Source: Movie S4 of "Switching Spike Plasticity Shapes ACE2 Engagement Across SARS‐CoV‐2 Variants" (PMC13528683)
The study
The authors film purified trimeric spike ectodomains from the ancestral Wuhan-1 virus and nine variants with high-speed atomic force microscopy (AFM), and separately measure their binding to the ACE2 receptor. The proteins carry prefusion-stabilising prolines and lack a working furin site.

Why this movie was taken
It is raw data for tracking the three receptor-binding domains (RBDs) of one spike. The protein lies on mica in buffer at room temperature; spikes with the stalk up and the three RBDs touching the mica were chosen for analysis. No cells, receptor or fluorescence are present: the orange-brown scale is AFM signal, normally brighter for higher points. Coloured dots mark manual tracking, apparently green, red and cyan for the RBD tips and dark blue for the spike centre; the last frame has none. Nominal field 80 x 80 nm, about 160 ms per frame; printed clock 0 to 149.76 s. The scale bar is unlabelled.

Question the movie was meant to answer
How do the RBDs of this spike move over time, and how far do they lie from its centre?

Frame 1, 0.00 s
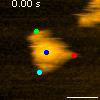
This is a single SARS-CoV-2 spike ectodomain: three identical chains, each carrying an S1 region with an N-terminal domain and an RBD, around a central S2 core. On virions, RBDs switch between a down position, tucked against the trimer apex, and an up position that exposes the ACE2-binding surface. Here the stabilising prolines and missing furin site hold back the fusion refolding, so the movie mainly probes how far and how independently the RBDs move without receptor.

At the start the trimer is splayed open on the mica, with a tall centre, consistent with the S2 core and stalk pointing up, and three lower lobes at the tracked tips. The tips sit roughly, but not exactly, a third of a turn apart, as expected for a trimer. One RBD reaches about 23 nm from the centre and the other two about 17–18 nm, if the nominal field holds. Those distances exceed the roughly 7 nm radius of a closed spike head in cryo-EM structures; opening probably contributes, but the AFM tip also broadens the outline. Ragged edges on two lobes may reflect motion during the line-by-line scan. Mica contact probably favours this spread pose, so it need not match the virion-bound state. Another particle, possibly a second spike, lies nearby.

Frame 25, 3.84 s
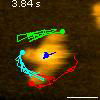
The trimer's three RBDs move partly on their own while the whole spike probably also turns on the mica. The RBD that started farthest out sweeps about 110° around the core, fastest in the first 1.3 s, while the next in the direction of its sweep advances about 80° with repeated reversals. The third swings back and forth throughout: about 40° forward and back within 0.64 s, then the opposite way to stand out as a thin arm near 1.9 s, before ending about 60° ahead.

A rigid trimer would keep its angles, but two gaps narrow to roughly 50° at different times, and one is about 170° now. Flexible S1 hinges, thermal motion and weak mica contacts probably explain this, though tip pushing could contribute. The tips now lie about 19–26 nm out, so S1 motion beyond a simple RBD tilt, plus tip broadening, seems likely. The core stays near its place apart from a brief tracked jump near 2.6 s. The lobes look alike, so the large turn depends on correct manual tracking.

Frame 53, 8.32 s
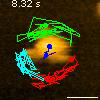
The trimer's RBDs now swing back and forth within partly separate sectors, so the earlier turn of the whole spike looks mostly reversible rather than sustained. The RBD that started farthest out returns about 90° toward its initial side, but not smoothly: it gets there by about 6 s, swings back, then flips again by about 60° in the last 0.64 s. The next RBD makes smaller excursions and ends near where it was.

The third ranges most widely. At 7.04 s it lies about 28 nm from the centre as a nearly separate lobe with no resolved connector, then by 7.36–7.68 s it sits on the other side at about 24–26 nm. A thin, flexible S1 linker would fit, though tip-driven displacement or a fast move during the scan could also produce this.

The core shifts about 7 nm, mainly between 5 and 7 s, toward the third RBD, while the other two keep similar territories. The core is therefore probably sliding or tilting over weakly held RBDs, rather than the whole image drifting. A full-width bright scan line at 5.76 s marks a brief disturbance of the tip just before most of this shift, so a push from the tip is possible.

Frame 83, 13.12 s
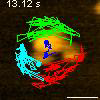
The spike now looks more splayed, as its arms switch sectors independently. The RBD that started farthest out drops back beneath the core by 8.96 s and stays there, about 16–20 nm away, until roughly 10.9 s. By 11.52 s it has swung some 85° and reaches about 30 nm, its longest extension so far, where it remains. The third RBD crosses its own sector the opposite way in that 0.64 s, which argues against whole-spike rotation, and later swings back and forth again.

The remaining RBD, mostly at the core's flank, ends about 70° around, near the vacated sector, with bare mica visible between it and the extended arm. Vacated space may permit that move, but the frames don't show coupling between arms.

The sustained extension suggests a temporary mica contact holding a flexible S1 arm, though tip pulling is possible. The core creeps only about 4 nm farther, too little to explain the reach. Swapped identities during the fast jump remain possible.

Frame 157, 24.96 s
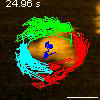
The spike settles into three persistent RBD territories, so its arms look flexibly tethered rather than freely circling the core. The RBD that started farthest out never visibly revisits the area beneath the core; its path instead fills an arc of about 65° along the flank, roughly 20–32 nm out. That weakens my suggestion that one mica contact pinned it. Brief contacts that form and break while the S1 hinge flexes fit better, with tip pushing still possible.

The neighbouring RBD reaches into the vacated area beneath the core near 19.2 s, and by the end its track extends to the opposite edge of its range, overlapping the third RBD's sector. The third mostly retraces its old territory.

The core shifts only about 4–5 nm, so this is mainly arm motion. A second particle slides to within a few nanometres by 23.04 s, then retreats without visible binding, showing that it is held only loosely on mica.

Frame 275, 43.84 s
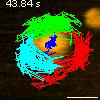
The spike keeps its three-territory arrangement while its core again slides or tilts toward the third RBD. The core's track extends about 8–9 nm that way, mainly between about 35 and 41 s, and a gap opens beneath it before protein fills much of that space again by 43.84 s.

The RBD that started farthest out stays mainly on its flank. Near 40.6 s it appears as a small outlying lobe about 33 nm from the core with no resolved connector, so a flexible S1 tether probably spans the gap. The neighbouring RBD extends its track inward and beneath the core, partly following the core's shift, as a tethered arm might. The third RBD makes two brief outward excursions, at 38.1–38.4 s and 41.0–41.3 s. In the first it stands out as a lobe some 23 nm from the core, and in both it sweeps toward the first RBD's flank, then returns.

Because the tracks accumulate, their broader areas show more sampling, not necessarily greater mobility. The second particle repeatedly comes and goes without visible binding, so stable contact with it is unlikely to explain these reaches; weak mica contacts or tip pushing remain possible.

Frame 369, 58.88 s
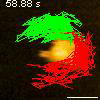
The core reverses its earlier slide, so its motion looks like wandering on weakly held arms rather than steady travel. Mostly between about 46 and 51 s, its track runs back roughly 15 nm from its farthest point toward the third RBD, and bare mica opens in the space it left. The third RBD's track extends inward on that side, as a tether dragged behind the core might.

The RBD that started farthest out leaves its flank, so its confinement there was temporary. It shows as a small lobe beneath the core at 45.44 s, and as an outlying lobe about 24 nm out near the lower flank from about 50.6 s, moving on beneath the core by 53–56 s. The neighbouring RBD also swings beneath the core, reaching about 23 nm out near 55.4 s, so the two territories now overlap there.

The core's and neighbouring RBD's track overlays disappear by 56.0 and 58.9 s, which is an annotation change, not protein loss. The uncovered spike shows a tapered arm about 17 nm from the core, probably that neighbouring RBD on its S1 connector. The second particle comes and goes without visible binding.

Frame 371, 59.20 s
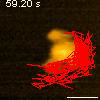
The spike's neighbouring RBD arm appears to swing about 35° around the core in 0.32 s. The tapered arm that projected from the side at 58.88 s is gone, and a dimmer projection now slants toward the area beneath the core, about 18 nm out. The similar reach suggests pivoting on a flexible S1 hinge rather than retraction. The remaining overlay hides part of this projection, so it could instead belong to the RBD that started farthest out.

The third RBD's track overlay has ended, uncovering a rounded lobe centred about 15 nm from the core and joined to it by a narrower, lower neck. The lobe was hidden before, so it need not have just moved there. At roughly 10–13 nm across, it is wider than a lone RBD (about 4–5 nm), so it probably includes other S1 domains as well as tip broadening. The core shifts only about 2 nm, too little to explain the arm's swing.

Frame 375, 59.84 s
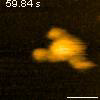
The spike's neighbouring RBD arm draws in and re-extends while its S1 hinge swings back. Its outer lobe lies about 13 nm from the core at 59.52 s, then about 18 nm out on the side it had left, roughly 25° back from the slanting projection. This corrects my pivot-only reading: reach can change too.

The last track overlay has ended, so all three arms are visible together. The RBD that started farthest out is probably the elongated arm centred about 20 nm from the core on the opposite lower flank, still joined by a dimmer bridge. The slanting projection was therefore probably the neighbour's, as first suggested. The third RBD stays about 14–15 nm out, so the arms move unequally around a core wandering only 3–4 nm, with gaps of roughly 80°, 135° and 145°.

The core's streaked flank could be S1 moving faster than the scan, or the AFM tip losing contact there.

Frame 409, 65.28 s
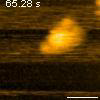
The spike's arms keep folding in and reaching out several times a second, so its outline switches between splayed and compact without a steady trend. The probable third RBD shortens toward the core and is not resolved at 61.44 s. It returns as a slanting streak at 61.76 s, is lost again at 62.08 s, and by 62.72 s stands above the core about 15 nm away before leaning toward the upper right by 63.36 s. It probably tucks against or under the core, or blurs while moving.

The arm probably carrying the RBD that started farthest out swings beneath the core and back repeatedly: beneath at 60.16, 61.76 and 62.72 s, on its old flank at 60.48 s and, as a streaked lobe, at 62.08 s. A slender arm reaches about 22 nm on that flank again at 64.32 s. Each swing of some 40–60° takes 0.32–0.64 s, so a freely flexing hinge fits better than one slow movement.

The core moves about 8–9 nm in steps toward the third RBD, resuming its wandering. Only two projections remain clear at 65.28 s, but banded background could hide a low arm, so the compact form doesn't establish closed RBDs. With no tracking overlay, arm identities are now inferred. The second particle reappears without visible contact.

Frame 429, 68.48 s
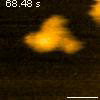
The spike reopens into a clear three-armed form, so the compact outline at 65.28 s was transient and all three S1 arms remain mobile. By 65.92 s the poorly resolved arm stands about 21 nm from the core on a narrow neck. It had probably been folded against the core or blurred by its motion.

All three arms then turn the same way by 66.56 s, though by unequal amounts (roughly 25–70°), so partial whole-spike rotation may contribute. They soon diverge: the reappeared arm continues for about another 25°, while the upper arm swings back. The left arm dips toward the lower left at 67.52 s and is back by 67.84 s. Both fit flexible S1 hinges.

The core stays nearly still until 68.16 s, then shifts about 9 nm within 0.32 s. Two arms shift about as far with it, but the upper tip and the second particle, which lie in the upper part of the frame, stay almost in place. A contact holding that tip would not hold the separate particle too, so a movement of the scan area partway through the frame is a likelier cause than the spike sliding. Individual RBD identities remain uncertain.

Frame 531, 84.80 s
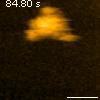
The spike keeps its three-armed form while its S1 arms repeatedly change reach and angle, as expected of flexible tethers. By 68.80 s the upper tip and the second particle have made the same sideways shift as the core, so that shift was probably a recentring of the scan, not the spike moving over a held tip.

The right arm, opposite the left-hand tip, reaches about 24 nm by 71.04 s, on a low connector. Between 72.00 and 72.32 s the upper arm swings more than 90° over the core and arches out to the left, its lobe about 23 nm away, then is drawn in again by 72.64 s. By 76.80 s two shorter arms straddle the space beneath the core, by 79.36 s the arms are splayed again, and at 81.92 s the outline is more compact. The spike ends with arms roughly 12, 14 and 24 nm out and gaps of about 100–150°. Identities cannot be followed through these changes.

At 73.92 and 79.36 s the spike shows more than three projections, some only thin streaks. A fast arm probably crossed several scan lines in different places, though separate S1 domains or loose material are possible.

The core creeps about 12–13 nm toward the upper arm. Arm outlines also shift that way, so image drift or whole-spike sliding probably contributes. The second particle is last seen near 72 s, so contact with it isn't needed for the later motions.

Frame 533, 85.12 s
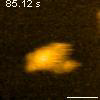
The spike's upper S1 arm probably swings toward its long right-hand arm while the other arms largely hold their pose. The upper lobe, about 12 nm from the core at 84.80 s, is gone. Protein now extends from the core's upper right flank, with a streaked edge roughly 18 nm out. If this is the same arm, it pivoted about 35° and lengthened, with the streaks suggesting motion during the scan. The long arm stays about 22–23 nm out, and the shorter lower arm about 13 nm, so only one hinge needs to have flexed strongly.

The core and both lower arms also appear about 22–27 nm lower together, but this is probably the scan area being recentred rather than the spike sliding. The kept pose and the second particle's return to view fit that reading, though a real jump cannot be excluded. If it was a drift correction, the earlier core creep was probably at least partly drift.

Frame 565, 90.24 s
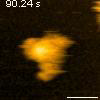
The spike's S1 arms swing independently and reverse within fractions of a second. The upper arm swings over the core to become a rounded lobe about 16 nm out at 87.68 s, across a dim neck that suggests a low or thin connector. The lower arm also swings, from beneath the core to its lower right flank.

By 88.32 s all three arms stand apart, the left one on a narrow neck. The upper arm then sweeps about 75° toward the right by 89.60 s. Meanwhile the lower arm drops beneath the core at 88.96 s and is back on its flank by 89.28 s, and the left arm dips by only about 20° and recovers. Such separate swings need flexing S1 hinges.

Comparing 89.60 with 90.24 s alone, all three arms seem to turn the same way by roughly 10–35°, but the step between shows otherwise. At 89.92 s the right-hand arms close to about 45° apart, the lower one moving against the apparent turn, before it swings beneath the core. Hinge motion therefore explains this better than rotation of the whole trimer. Left-arm reach shortens to about 12 nm by the end; the others stay near 22 nm.

The core creeps about 7 nm in its pre-recentring direction, which fits slow image drift, though spike sliding remains possible.

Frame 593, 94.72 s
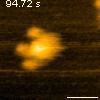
The spike's S1 arms regroup on one side of an almost stationary core, so hinge motion explains this better than sliding or rigid turning. The lower arm is a lobe about 21 nm out on a dim neck from 90.88 to 91.84 s. It shortens by 92.48 s, then swings about 30° by 93.44 s, ending about 15 nm out. The former right arm is merged with protein domed over the core at 90.88 s, but stands out again above the core at 91.84–92.16 s and to the upper right at 92.80 s. By 93.12 s it lies at the upper left, a swing of about 100° in 0.32 s that completes the grouping.

From 93.44 s three lobes persist within about 135°, each about 12–16 nm out, while a broad, streaked body fills the opposite flank. Because the right arm probably joined the other two, these are most likely the three RBD-bearing arms, and strong hinge flexing, perhaps with core tilt, has broken the threefold layout. Four projections at 91.52 s leave another reading open: one lobe may be a separate S1 domain or a fast arm imaged twice. The core's earlier creep has nearly stopped.

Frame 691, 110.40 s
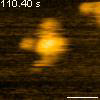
The spike's one-sided grouping proves loose and temporary, as single arms swing out and back within about a second. The upper arm leaves the group by 95.36 s, swinging some 65–75° to the upper right, and is back by 96.64 s. By 97.92 s the upper and lower arms have swung in opposite directions, away from the left arm, which whole-spike rotation cannot explain. No fourth arm emerges from the streaked flank, favouring my reading that the three lobes were the RBD-bearing arms.

From about 100.5 to 101.8 s the lower arm crowds beside the left one again, then drops back beneath the core by 102.40 s. The similar poses at 102.40 and 104.96 s are revisits, not a held state, because the arms swing and the outline turns compact in between. Near 107.5 s the lower arm swings about 100° to the right flank while the upper arm turns toward the left one. The lower arm stands about 20 nm out at the lower right at 108.80 s, and is beneath the core again, as streaks, by 110.40 s.

The core shifts about 11 nm after 104.96 s, roughly 8 nm of it in the last 0.32 s. In that step the left arm's tip and the second particle move the same way by about 3–4 nm, so a scan shift probably explains part, and core sliding or tilting the rest. The two particles remain visibly separate.

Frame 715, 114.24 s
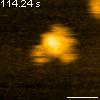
The spike shows two kinds of motion in quick succession: one S1 arm swinging alone, then what looks like a reversible turn of most of the trimer. By 111.04 s the upper arm swings about 65° toward the left arm and is back by 111.68 s, while the left arm turns by no more than about 20°, as a flexing hinge would allow. The lower arm, resolved again as a lobe, has moved from beneath the core to its lower right flank, reaching about 20 nm by 111.68 s.

By 113.60 s all three arms have turned the same way by roughly 35–60°, and by 114.24 s all have turned back by unequal amounts (about 25–75°). Partial rotation on weak mica contacts plus hinge flexing fits best, though tip pushing could contribute and identities are inferred. Separate streaks beside the left arm suggest motion during the scan. The core shifts only about 3–4 nm, and the second particle moves away without visible contact.

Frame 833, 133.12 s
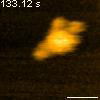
The spike moves through arm layouts in steps of a fraction of a second, so similar poses seen seconds apart look like revisits rather than held states. Until about 118.7 s one arm mostly points up, one left and one to the lower right. The lower arm then sweeps across: it is a lobe at the lower right at 119.04 s, lies beneath the core about 21 nm out on only a faint connector at 119.68 s, and joins the core at the lower left by 120.00 s. Two arms then share the upper side, between about 50° and 105° apart, until about 122.6 s. The left arm vacates its old side within 0.32 s, so it probably swung upward while all three turned the same way unequally, though the lobes look too alike to be sure.

By 123.52 s arms again point up, left and to the lower right. At 126.72 s the left arm ends in a lobe about 24 nm out with no resolved connector, but it is joined to the core again by 127.04 s, which fits a thin, intact tether. From 127.36 to 131.20 s the trimer is mostly splayed almost threefold, and by 133.12 s two arms again crowd the upper side, about 50° apart, opposite a third at the lower left.

The core shifts only about 6 nm overall. The second particle comes within a few nanometres of the upper arm at 129.28 s, then retreats without resolved contact.

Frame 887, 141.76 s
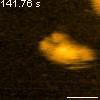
The spike passes through several arm layouts without keeping any of them. The arm crowded beside the upper one is lost in a streaked flank at 134.40 s. By 136.00 s, lobes lie left, upper right and right, and an extra streak at lower right probably records an arm moving during the scan; a distinct lobe stands there at 136.32 s. At 137.60 s the right arm is only a thin, detached streak about 21 nm out, consistent with a fast tip on a low tether.

The trimer then opens almost threefold at 138.88 s, with arms about 15–18 nm out, and by 140.16 s again has two arms on the upper right opposite one at the lower left. By 141.76 s the left and upper lobes have probably hinged together, narrowing their gap from about 115° to 50°. Rigid rotation cannot produce this. The core shifts about 7 nm over these last 1.6 s, so sliding, tilt or drift may contribute. The second particle returns without visible contact.

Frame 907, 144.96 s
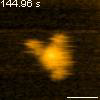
The spike's tight pairing of left and upper S1 arms proves short-lived. By 142.08 s the upper arm has probably swung about 50° away from the left one, and by 143.36 s about 100°, ending as a thin streak some 20 nm out, as a fast or low-lying tip would look. The former right arm swings about 65° the same way to beneath the core, while the left arm varies by only about 30°. Some whole-spike turning may contribute, but such unequal angles require hinge flexing.

At 144.00 s the trimer is nearly threefold, with arms about 15–18 nm out. The upper arm then swings back roughly 40° by 144.96 s, while the lower arm ends near its 144.00 s pose after a brief swing, so the threefold layout isn't a resting state.

The core shifts about 8 nm toward the left arm between 143.36 and 144.64 s, and that arm's reach shortens meanwhile, consistent with sliding or tilting, though drift could contribute. Streaks along all the right-hand edges at 144.96 s probably reflect the AFM tip losing contact, not a hidden arm.

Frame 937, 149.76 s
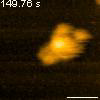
The spike ends the movie still flexing its S1 arms, with no sign of settling into a closed or fully open state. By 145.92 s its upper arm is no longer resolved, so it probably folded against the core or blurred. By 146.56 s that arm shows again as a slanting streak, and the left arm has swung about 45° to the lower left.

The lower arm then sweeps about 65° to the right flank by 147.20 s while the other two turn only about 10–20°, as independent hinges would allow. From 148.16 to 149.12 s the lower-left arm swings about 50° beneath the core, and the upper arm again merges with it.

At the end, arms about 12 and 20 nm out lie roughly 55° apart, opposite a third at about 15 nm. This recalls the old paired pose, but such varied steps in between suggest revisiting, not switching between two states. The core shifts about 11 nm overall, so sliding or drift may contribute. Without receptor, none of this shows ACE2 engagement.

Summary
The spike behaves as a core, probably S2 with the stalk up, carrying three flexibly hinged S1 arms that end in the RBDs. It starts splayed on mica at 0.00 s and never settles into a lasting closed or fully open form. From about 13 to 44 s, the tracked RBDs keep mostly to three overlapping territories, but one later leaves its flank (from about 45 s, clearly at 51–56 s). After the overlays end near 59 s, arm identities are inferred. The outline is compact at 65.28 s, clearly three-armed at 68.48 s, crowded on one side at 93–97 s with brief breaks, and reopened by 97.92 s. Arms often swing 40–100° and back within 0.3–1 s, by unequal amounts, which requires hinge flexing; one shared turn (near 113.6 s) suggests some whole-spike rotation. The core seems to wander, but sideways steps at 68.5 s and partly at 110.4 s, and the drop at 85.12 s, are probably shifts of the scan area, and slow drift adds to the rest. Thermal motion against weak mica contacts probably drives the arms, with AFM-tip pushing possible; earlier work of this kind reported no noticeable dragging by the tip [PMC9789309]. The spike ends at 149.76 s still rearranging.

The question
The movie answers this partly. The RBD-bearing arms move reversibly and unequally, changing both angle and reach within fractions of a second. While tracking is clear (0–16 s), the marked tips lie mostly about 16–27 nm from the centre (median about 21 nm), with excursions to about 30 nm (11.52 s) and 33 nm (40.6 s). After tracking ends, lobe centres lie about 12–24 nm out. Earlier high-speed AFM of Wuhan-1 spikes gave 10–20 nm from the central axis, with arc-like motion in three rough shares of the circle [PMC9789309]. The start (0.00 s) and the accumulated tracks at 43.84 s best show reach and territories; 68.80 and 106.88 s show separate lobes without overlay. A same-length bar labelled 25 nm in Movie S1 supports the 80 nm field, but tip broadening still inflates distances. Lobes look alike, fast moves streak, and identities are uncertain after tracking ends. One spike of an uncertain variant, without ACE2, cannot show variant-specific motion or link motion to binding.

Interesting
1. Whole S1 arms may swing out, not RBDs alone. Some lobes were about 10–13 nm wide, and some lay far out without a resolved connector, one rejoining the core within 0.32 s (126.72–127.04 s). This could reflect reversible trimer opening, as hydrogen–deuterium exchange and sedimentation studies suggest for other spike ectodomains [PMC10573103]. Moderate confidence; test with interprotomer disulfide locks and domain-specific antibody fragments.

2. Arms may flex nearly independently. One swung about 65° and returned by 111.68 s while another turned no more than about 20°. Each RBD could then sample ACE2-accessible poses separately. Moderate confidence in unequal motion, low in independence; test angular correlations across many spikes at full frame rate, with one arm labelled and tip force varied.

3. Openness may differ between single spikes. In Movie S12 of the same study the spike stays compact for most of its film, with early tracked tips mostly about 15–18 nm out and arms rarely resolved, whereas here they stand apart almost throughout. Tip broadening or mica alone would not obviously give this difference; variant, adsorption pose or particle condition could. Low confidence, one spike each; test many spikes per variant under the same scan settings, scored blind.

